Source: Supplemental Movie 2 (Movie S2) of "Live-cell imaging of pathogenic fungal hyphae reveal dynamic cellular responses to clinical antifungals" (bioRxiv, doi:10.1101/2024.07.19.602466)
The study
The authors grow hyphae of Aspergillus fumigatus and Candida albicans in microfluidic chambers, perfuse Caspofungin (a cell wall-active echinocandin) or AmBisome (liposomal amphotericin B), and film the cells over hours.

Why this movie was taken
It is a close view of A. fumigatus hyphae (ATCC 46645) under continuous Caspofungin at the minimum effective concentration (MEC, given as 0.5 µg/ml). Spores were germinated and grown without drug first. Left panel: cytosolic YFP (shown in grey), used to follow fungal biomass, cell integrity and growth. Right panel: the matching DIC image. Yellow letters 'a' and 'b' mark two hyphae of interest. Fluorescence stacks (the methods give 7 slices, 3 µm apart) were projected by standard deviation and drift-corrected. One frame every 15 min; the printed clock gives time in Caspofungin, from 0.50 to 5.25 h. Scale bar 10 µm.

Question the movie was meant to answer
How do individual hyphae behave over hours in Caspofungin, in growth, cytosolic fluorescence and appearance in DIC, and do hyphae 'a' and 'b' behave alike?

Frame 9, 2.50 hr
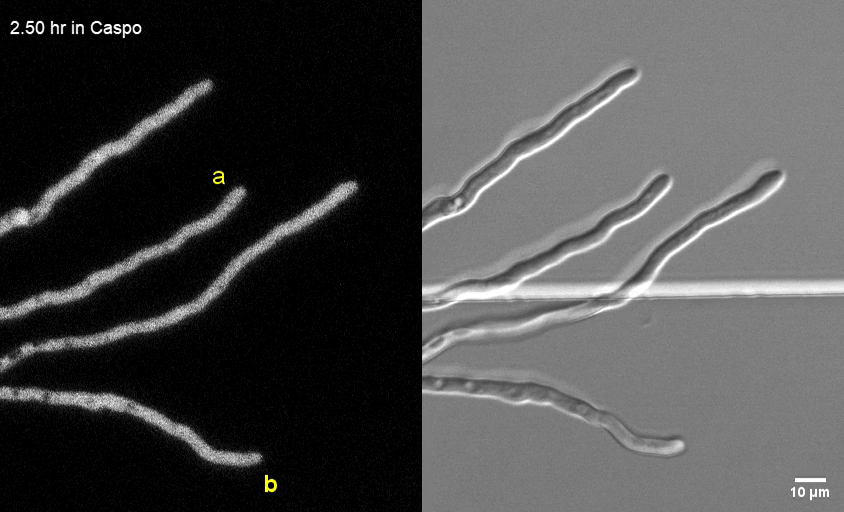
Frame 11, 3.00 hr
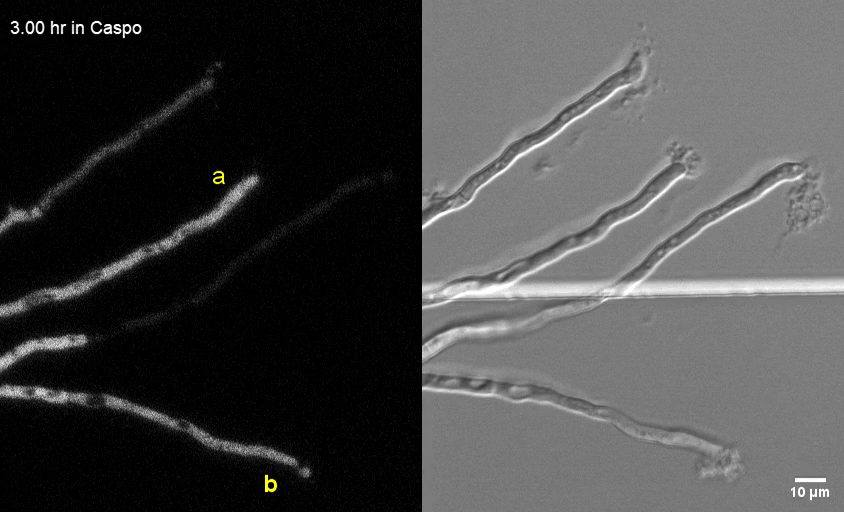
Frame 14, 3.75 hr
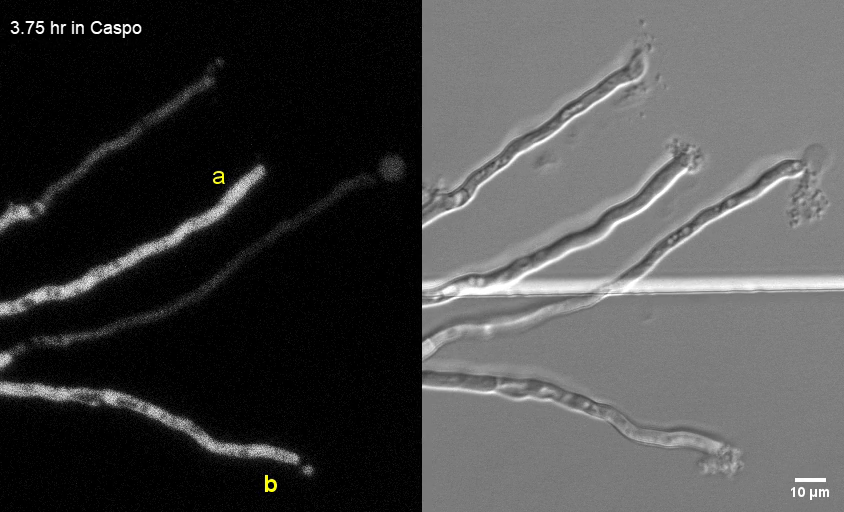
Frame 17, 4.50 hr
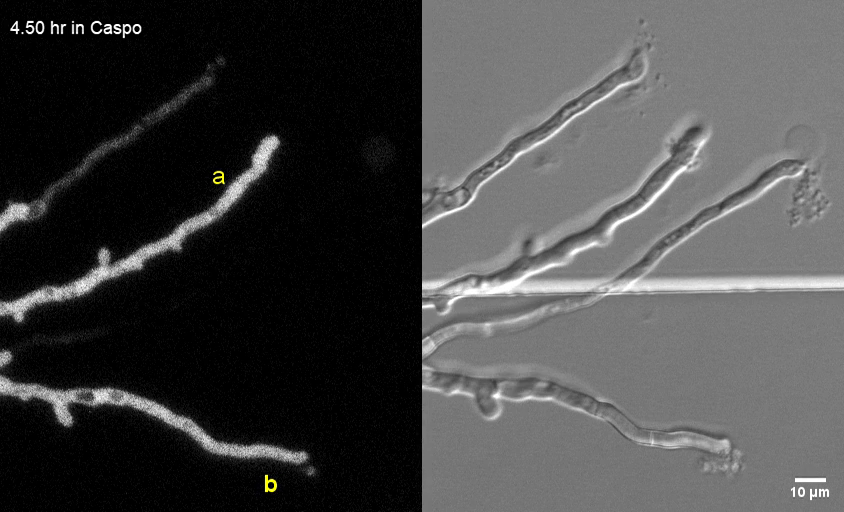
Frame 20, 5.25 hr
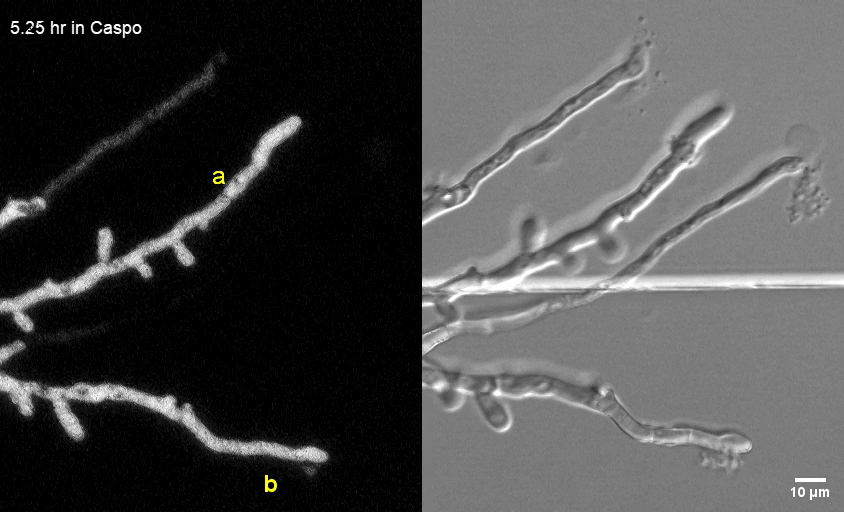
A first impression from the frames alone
A burst apex closes, refills and becomes the growing tip again in the continued presence of drug. At 2.75 h 'a' has ejected granular cytoplasm, narrowed and dimmed. By 3.00 h it is wider and brighter again, and from about 4.00 h a blunt tip pushes out through the debris and keeps elongating to 5.25 h. Known echinocandin survival relies mainly on septal plugging with regrowth from the compartment behind. Here the damaged compartment itself is rescued and reuses the wound site. How it closes (membrane resealing, coagulated cytoplasm acting as a plug, new chitin-rich wall) is inference. The debris collar that stays on the tip is a candidate plug.

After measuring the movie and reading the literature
Burst fungal tip refills and regrows in drug
A mould filament that bursts at its tip in caspofungin keeps over half of its fluorescent contents, swells back to full width within about half an hour, and about an hour after bursting pushes a new tip out through its own debris; the authors already filmed, named and later counted this behaviour.

How the burst tip closes was not tested: these movies have 15 min sampling and no membrane, impermeant-dye or chitin channel. What follows concerns the behaviour, and it is already in the source paper.

Caspofungin weakens the growing tip of Aspergillus fumigatus until it bursts. The usual account is that the burst compartment is lost, a septum is plugged, and growth restarts from that septum. The first reader proposed that in hypha 'a' the burst compartment is itself saved and reuses its wound.

For 'a' this holds. Between 2.50 and 2.75 h the apex ejects granular material. Over the ~90 µm in view fluorescence falls by 33-39% and fluorescent width by about a third. Neighbours not yet burst do not dim. At 3.00 h the apical region is back to 93% and the base to 78%; apical width is restored by 3.25 h. The tip creeps at most 1.6 µm until 3.50 h, then extends by about 3 µm per frame along the old axis, leaving debris beside its neck.

An intrahyphal hypha is unlikely. Fluorescence returns along the whole length at once, without a front; in Movie 1 hypha b, where such growth occurs, the front is plainly visible. A septum ~17 µm behind the old apex is strong only from 4.50 h, after outgrowth, although a weak dip near it at 2.75 h speaks mildly against this.

Recovery is not the rule. Of 14 bursts measured, 6 recovered: 2 of 4 here, 1 of 1 in Movie S3, and 3 of 9 in Movie 1, where for two I measured refilling but not extension. The debris collar is also present on hyphae that die, so it is poor evidence for a plug.

The preprint calls this 'resuscitative growth', cites hypha 'a', and its legend describes it. The journal version reports 33 of 81 lysed tips, with delays from 45 min, for this hypha, to 9 h. My timing agrees; the preprint's 15-30 min fits fluorescence recovery only.

I looked for something left over. Nearly emptied compartments never recovered (0 of 5, against 6 of 9 of the others), but my first idea of a threshold near one third failed when all movies were measured alike: three hyphae that kept 35-40% also died. With Movie 1 alone the difference is not significant (p = 0.17). It is a lead at most, and early retention may just mean the wound had already closed.

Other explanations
1. Intrahyphal hypha from a septum further back (~0.05). Against: YFP rose over ~90 µm at once, full width, with no front. Positive control: in Movie 1 hypha b a bright front visibly advances into the dim shell over 5.25-7.5 h, and Movie S1 shows the same kind of front, so such a front would be seen at this sampling. For: the base of 'a' is outside the frame.
2. New tip from a septum just behind the apex (~0.04). Against: the septum line is strong only from frame 17, after outgrowth. For: a weak dip at frame 10, 6 px away.
3. Focus, bleaching, gain or projection artefact (~0.01). Against: neighbours unchanged in the same frame; DIC shows the burst.
4. Apex never opened, debris from elsewhere (~0.01). Against: debris appears at the apex in the frame where 'a' loses YFP and width, before any neighbour bursts.
5. Debris collar is the functional plug (~0.15, cannot tell; concerns mechanism, compatible with the main reading).

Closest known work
Nearest: PMC12884456 (opened; Results on A. fumigatus plus keyword passages): the published version of the source, same hypha, same conclusion, 33/81 counted. Nothing of the first reader's finding is left as new. It compares delay with and without an apical fluorescent mass (no difference); in the passages I read it does not relate retained cytosol to outcome.
PMC11069582 (opened, keyword passages): caspofungin lysis confined by septal plugging, new tips from the apical-most septum as intrahyphal hyphae. Same drug and lysis; differs in that the lysed compartment is treated as lost.
PMC13321839 (opened, keyword search): chitin regulation limits tip lysis; the search found rescue-related terms only in its references.
PMC5610538 (not opened, seen in a reference list): tip lysis with regenerative intrahyphal growth.
PMC5519613, PMC5345055, PMC5745230 (abstracts only): Woronin-body plugging of septal pores after wounding.

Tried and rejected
Retention as a predictor: first drafted as a threshold near one third; the common metric removed it because main top kept 0.35 and died. The earlier 6/8 versus 0/6 grouping (Fisher p = 0.0097) mixed metrics and is withdrawn. Artefact of intensity or focus: rejected. Septum sealing the tip at frame 10: weak dip only (-5.8), strong line from frame 17. Intrahyphal growth: no front in 'a', though one is visible in Movie 1 b. Extracellular fluorescence on 'a': 2-5 grey levels beyond the tip against 1.4-1.9 background; it rises to 5.2 at frame 14, when the tip is close to that window, so the legend's 'no mass' is not contradicted but a faint signal is not excluded. Hypha b: fluorescence recovers but its leading edge stays at x 310-314 from frames 11-18 and moves only at 19-20 (321, 328), so delay differs from 'a'; the edge may include its apical mass. Bar-only registration of frames 9-10 disagreed by about 10 px in x along the featureless bar and was not used. Automatic tip trackers in Movie 1 and S3 failed, so extension of the two NW hyphae in Movie 1 was not measured, only refilling. Movie 1 hypha a later loses part of its fluorescence again. Late rises in Movie 1 tracks (b, NE) coincide with new branches and were not counted as recovery. Literature searches found nothing closer, but cover open titles and abstracts only.

